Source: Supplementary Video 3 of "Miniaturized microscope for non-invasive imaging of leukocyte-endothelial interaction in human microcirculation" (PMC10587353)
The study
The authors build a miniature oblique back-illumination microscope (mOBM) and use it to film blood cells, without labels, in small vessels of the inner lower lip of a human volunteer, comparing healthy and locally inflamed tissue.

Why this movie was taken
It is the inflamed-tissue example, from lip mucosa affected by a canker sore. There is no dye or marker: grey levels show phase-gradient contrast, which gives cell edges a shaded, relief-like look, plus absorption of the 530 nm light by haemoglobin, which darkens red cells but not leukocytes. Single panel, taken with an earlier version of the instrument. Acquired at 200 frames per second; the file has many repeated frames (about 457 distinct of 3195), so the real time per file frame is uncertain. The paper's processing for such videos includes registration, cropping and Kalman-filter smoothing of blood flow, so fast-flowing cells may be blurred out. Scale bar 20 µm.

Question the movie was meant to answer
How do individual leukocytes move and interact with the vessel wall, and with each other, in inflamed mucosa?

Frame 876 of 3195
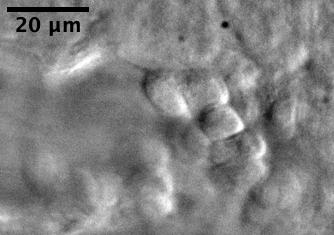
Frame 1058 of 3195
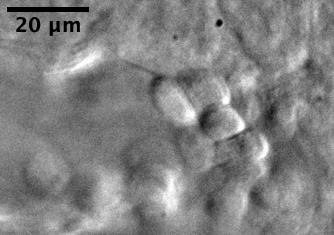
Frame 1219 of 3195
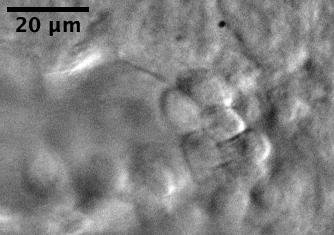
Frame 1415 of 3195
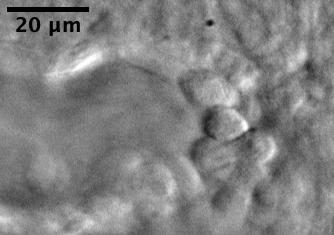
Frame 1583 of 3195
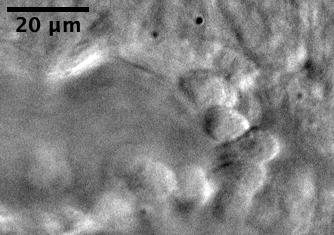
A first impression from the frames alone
Leukocytes parked on the lumen side of held leukocytes are shed, while the wall-side core survives. Seen: the teardrop cell (gone by 1277) and the newcomer (gone by 1551) are both lost after creeping along the flank of the stack, and the notes record a pale trace sweeping downstream each time. The first three stacked cells remain to the end. Established elsewhere: adherent leukocytes can capture others through PSGL-1 and L-selectin, which form short-lived bonds. Inference: the cluster may have two layers, a wall-bonded core and a weakly held outer layer that turns over. If so, a crowded human venule would hold and then return cells rather than simply collect them.

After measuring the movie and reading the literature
Waiting white cells slip past a fixed row
In one inflamed human lip vessel, three of five white cells that came to rest beside a stationary row of white cells later slid across the row and vanished on its far side, while two stayed put.

The first reader saw two leukocytes lost from the upstream face of a stationary row and inferred a weak outer layer shed into the stream. The losses are real; the route and the layering are not as described.

First, what counts against the layering. I followed five lumen-side cells at this cluster: three left, and two stayed to the last frame with little movement. Being on the outside does not by itself mean being shed. Wall bonding, depth and molecules cannot be tested in a label-free, single-plane, smoothed film.

Second, the route. The teardrop cell rests against the row until about file frame 1213 and its image fades over 40 frames. Part of that fade is an afterimage of the temporal smoothing. At the same moment a pale body slides across the second held cell and fades at (147,281) by 1255, about 19 µm away; the newcomer does likewise from 1459 to 1495, about 14 µm. Kymographs through the row show both, and lanes along the lumen face show neither. A blind scan of directions picks 10 and 0 degrees, straight across the row. The same paths at other times, reversed or moved into the lumen never reach the observed brightness, with or without smoothing correction, although those paths were picked on the same data. A third cell crosses slowly between 2623 and 2959 and fades higher up, so a single common exit is only loosely supported.

The first two held cells persist; the third keeps its place but changes too much for certain identity.

My reading, at about 70%, is that the vessel continues beyond or beneath the row, which some cells pass over, under or between. The far side flickers more than tissue and less than lumen, but that flicker did not rise relative to the lumen after the crossings, and flow direction could not be measured. Entry into tissue is unlikely at this pace, but the clock is uncertain, so it is not excluded. Return to flow is inference.

The two healthy-tissue movies contain no such row. The paper reports stop-and-go rolling and adherent clusters, and excludes cells that detached after brief contact; its figures show no crossing. Rolling on arrested neutrophils, and clusters that gain and lose cells, are described in PMC5437312. What remains new is three label-free crossings of a stationary row in one vessel of one volunteer: a new case of a known kind.

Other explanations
1. Shedding of a weakly held outer layer into the main stream (reader), 8%. For: sudden loss while two core cells stay. Against: 0 of 3 departures took the lumen face, and 2 of 5 outer cells stayed.
2. Sinking out of focus in place, 5%. For: an apparent fade, slower for the teardrop (about 0.75 per kept frame) than the filter's afterimage (about 0.49). Against: a moving body appears at the same moment, and the result holds with no filter correction.
3. Brightening of held cells, or processing ghosts, 5%. For: the second and right-hand cells appear to shift about 3 px at the crossing, so their image does change. Against: the body moves 14-19 µm and beyond them; ghosts stay in place.
4. Passage through the vessel wall into tissue, 12%. For: the cells vanish on what was read as the wall side, depth is unresolved and the clock is uncertain. Against: a dash of a few dozen file frames; wall crossing normally takes minutes (established knowledge).
The selectin mechanism is untested in this label-free film.

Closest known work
NEAREST OPENED: PMC5437312 (passages). States that L-selectin/PSGL-1 lets neutrophils roll on already arrested neutrophils; in mouse venules unstable rolling clusters add cells, dissociate and break up before permanently occluding. Same: leukocytes held briefly by others, then released. Differs: mouse, rolling clusters, mutant L-selectin. LEFT AS NEW: three label-free views, in one human vessel, of leukocytes waiting at a stationary row and then crossing it.
- PMC10587353 (source, opened): same film; stop-and-go rolling and clusters, no crossing.
- PMC2193449 (tried, not openly available): secondary capture in vivo, title only.
- PMC6164176 (listing only): counts of rolling and adhered leukocytes in human sepsis.
- PMC6008471 (listing only): adhesion at venule expansions; geometry lead.

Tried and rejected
- Reader's downstream lumen exit: no supporting track.
- Two-layer turnover: 2 of 5 outer cells stayed.
- Flow direction by cross-correlation: peaked at zero shift everywhere, uninformative.
- More flow beyond the row after the crossings: flicker rose 5.27 to 6.62 but lumen rose 7.81 to 9.63.
- Decay rate alone as a test of sinking: ambiguous.
- Template tracks of the teardrop and newcomer far from the events locked on to other structures; not used there.
- Event-detector hits at 805, 2491 and 2791-2803 not accepted as cells.
- Push of held cells by a passing cell: apparent 3-4 px shifts may be loss of image overlap.

